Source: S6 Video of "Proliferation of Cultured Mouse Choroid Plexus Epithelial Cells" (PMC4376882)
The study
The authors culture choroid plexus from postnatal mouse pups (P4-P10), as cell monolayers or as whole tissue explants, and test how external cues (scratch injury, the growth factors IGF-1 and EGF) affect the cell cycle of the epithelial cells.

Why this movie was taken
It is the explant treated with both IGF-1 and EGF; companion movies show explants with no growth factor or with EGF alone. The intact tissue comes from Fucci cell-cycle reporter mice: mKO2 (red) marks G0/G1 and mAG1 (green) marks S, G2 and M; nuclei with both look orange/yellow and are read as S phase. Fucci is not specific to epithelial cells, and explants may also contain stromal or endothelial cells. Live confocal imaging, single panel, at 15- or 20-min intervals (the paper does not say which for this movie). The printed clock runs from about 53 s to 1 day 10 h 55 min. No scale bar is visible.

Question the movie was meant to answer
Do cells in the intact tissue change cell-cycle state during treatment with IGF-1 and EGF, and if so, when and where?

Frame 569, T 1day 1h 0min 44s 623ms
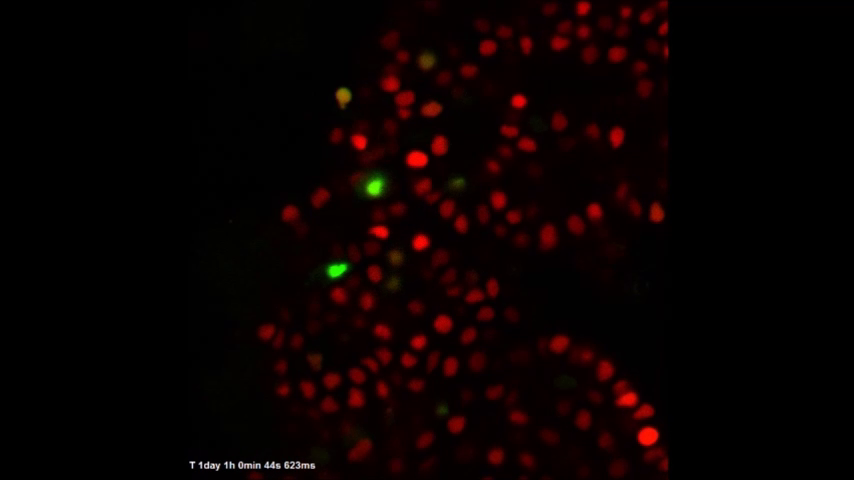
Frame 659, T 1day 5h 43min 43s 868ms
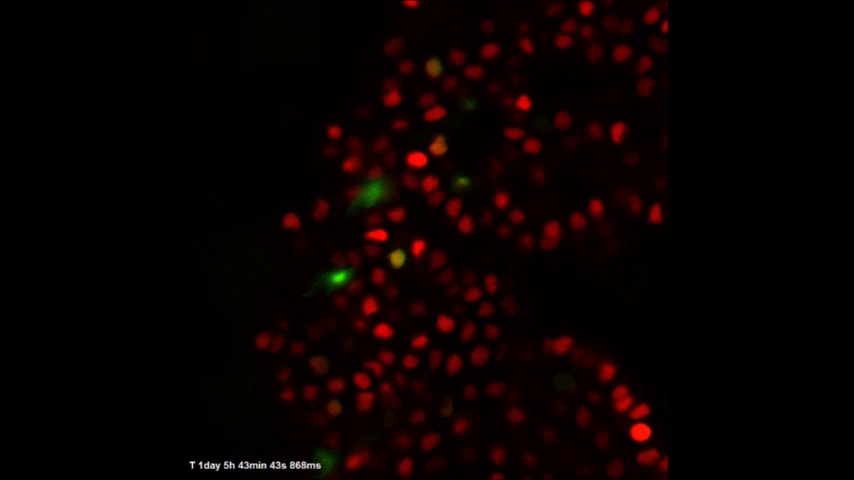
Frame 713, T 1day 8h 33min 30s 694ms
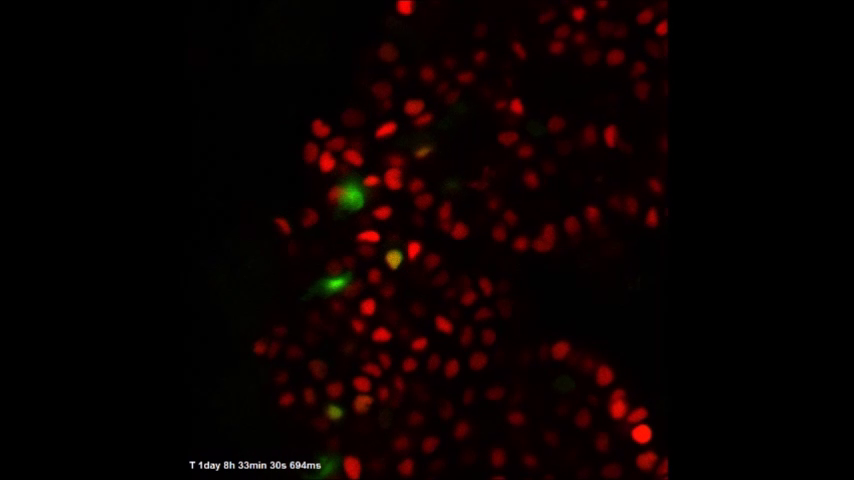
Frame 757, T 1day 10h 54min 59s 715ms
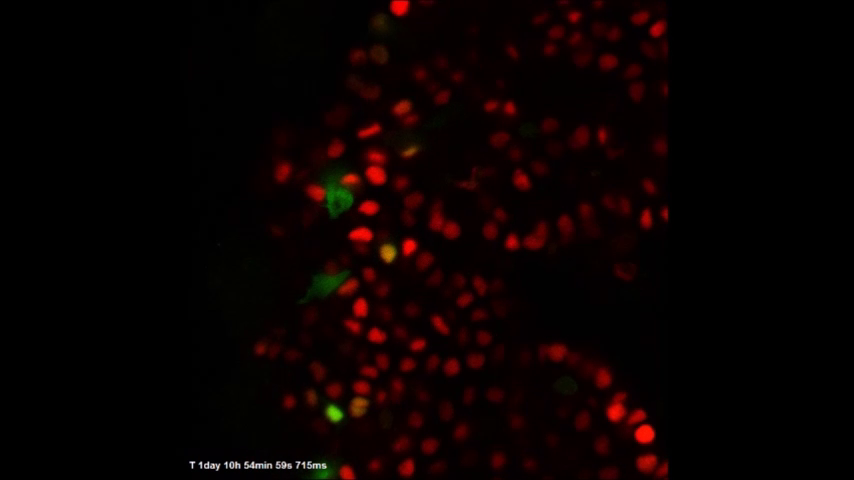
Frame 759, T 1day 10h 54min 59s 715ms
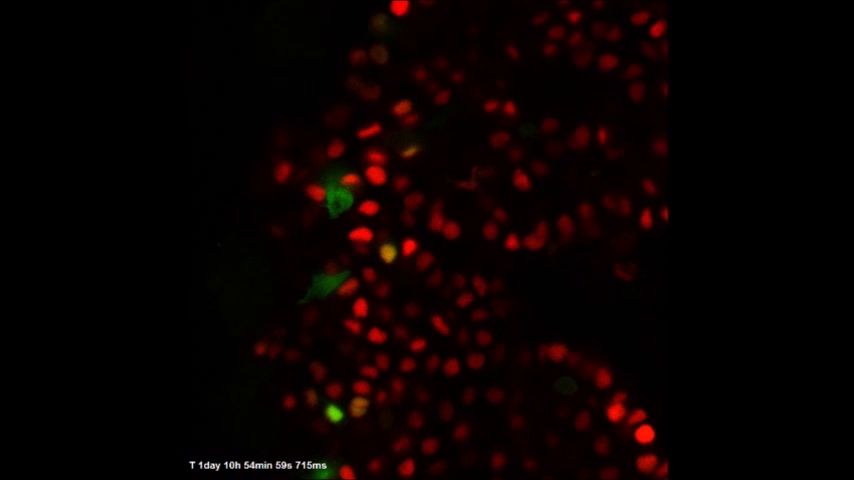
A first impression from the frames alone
The strongest mAG1-positive cells lose nuclear confinement of the reporter over hours. Seen: the notched cell acquires a halo at about 22-25 h, becomes a blurred cell-wide patch by about 29 h, rounds at about 31-33 h and is irregular with a dark centre by 35 h. The second cell fills a tapering process and later loses its bright nuclear core. By my earlier notes total mAG1 in the notched cell stayed roughly constant, so the protein moved rather than being destroyed. Known: mitotic envelope breakdown releases the reporter within minutes, and a checkpoint-held mitosis could keep it cell-wide for hours. Inference: slow nuclear-envelope leakage, failed nuclear import, G2 arrest with senescence-like enlargement, mitotic arrest or slippage, or dying cells. The gradual start argues against simple mitotic arrest.

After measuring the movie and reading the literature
Green cell-cycle reporter slowly fills two cells
In one growth-factor-treated piece of mouse choroid plexus, 2 of 15 tracked green objects slowly fill with a cell-cycle reporter that normally stays in the nucleus, clearly in one cell and only partly in the other, and the movie cannot tell why or what kind of cells they are.

What is missing comes first: no DNA, envelope, depth, viability or cell-type marker was recorded, and the no-growth-factor explant has no green cells. Cause, cell identity and any dependence on IGF-1 are therefore untested.

Fucci green (mAG1-geminin) should sit in the nucleus until the envelope opens at mitosis and then be destroyed. In this explant 2 of 15 green tracks depart from that; the other 13 never exceed a surround/core ratio of 0.128. The notched cell is the clean case. Between about 18 and 30 h its share of green in the brightest 220 pixels falls from 0.82 to 0.38, and the surround rises more than tenfold. It does so while its neighbours hold their brightness and position (frames 451-651), and its halo is twice that of the other cell at equal peak. The second cell fills a tapering process but keeps a bright nucleus until about frame 721. It crosses 0.25 only in the last three samples, when neighbouring red nuclei double in brightness.

The first reader's observation stands. Its claim that protein moved and was not destroyed is only compatible with the notched cell: summed green shows no trend from frame 539, but early frames are clipped, so a fall could be hidden. For the second cell, summed green falls from 53k to 36k with no gain around it, which goes against that claim.

For comparison, the one rounding event I measured in the S5 monolayer goes from compact to no green in about an hour or less. The explant cells take many hours, which disfavours ordinary mitosis. The late rounding and dark centre of the notched cell leave a held mitosis possible. Against a special effect, one EGF-alone cell also has a green tail and its ratio swings from 0.05 to 0.25 with focus, and the transfer repeats in 0 of 5 other movies.

My reading is slow loss of nuclear retention in one, perhaps two, undivided cells. Reshaping through the focal plane is the main rival, and the better account of the second cell's final fade.

The paper prints both patches in Fig 5D without comment; Fig 6 cannot show them. The nearest paper opened, FUCCI cardiomyocytes, has long green phases without division but no cytoplasmic reporter. What remains new is the slow spread itself, in very few cells. A z-stack with DNA and lamin markers would settle it.

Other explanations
1. Reshaping or out-of-plane movement, bringing an existing cytosolic pool into view: about 25% as main cause for A, more likely than not for B's fade after frame 721. For: checks. Against for A: halo grows with the core saturated and neighbours steady.

2. Prolonged mitosis, arrest or slippage: about 12%. For: A more rounded at frames 701-721, dark centre at the end. Against: gradual onset; B keeps a bright nucleus and a long process for over 8 h (frames 549-721). No chromosome marker, so not excluded.

3. Dying cells: about 8%. For: irregular outline and hole in A at the end. Against: green stays in the cell for hours, no fragments seen. No viability dye.

4. Non-epithelial cells with less nuclear reporter: can be true together with the best explanation. For: B's tapering shape; the bottom-left patch. The Fig 6 legend says EdU+ RFP-negative explant cells could be stromal or endothelial. Untested here.

5. Glare, saturation or compression alone: under 5%.

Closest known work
Nearest, PMC9081338 (opened by passages): FUCCI cardiomyocytes. Dividing and multinucleating cells drop geminin reporter sharply at envelope breakdown; polyploid G2-arrested cells keep it for 24.5 h, lose it slowly, and show no rounding or cytoplasmic reporter. Same: long green phase without division. Left as new: cytoplasmic spread over hours, in 1 clean and 1 partial cell.

PMC4977570 (opened by passages): mAG-geminin kept in doxorubicin-senescent, enlarged, flattened fibroblasts. Differs: no loss of nuclear confinement in passages read.

PMC10958192 (opened): geminin probe carries a nuclear localisation signal; claims more reliable nuclear labelling by Fucci5 than mAG/mKO2, but no measurement of mAG leakage in the text I read.

PMC4926759 (opened by passages): Fucci astrocytes pushed into S phase by arsenite then die; no localisation data seen.

PMC9773396 (abstract only): nuclear envelope permeability rises late in parvovirus infection; a different cause.

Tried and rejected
Glare or saturation as whole cause (matched-peak comparison). Global blur (red sharpness 2.6-3.0 throughout). Local drift around A during the main transfer (steady). All bright green nuclei spreading (13 of 15 tracks do not). The first census pooled repeat samples and clock text; replaced by linked tracks. S2 scratch monolayer: the nuclei viewed stay mainly compact, with a faint one-sided haze beside one, and one fades within an undivided nucleus; so slow green loss without spreading also occurs. Bottom-left cell could not be measured. S5 rim is bright-field halo, so green minus blue was used.

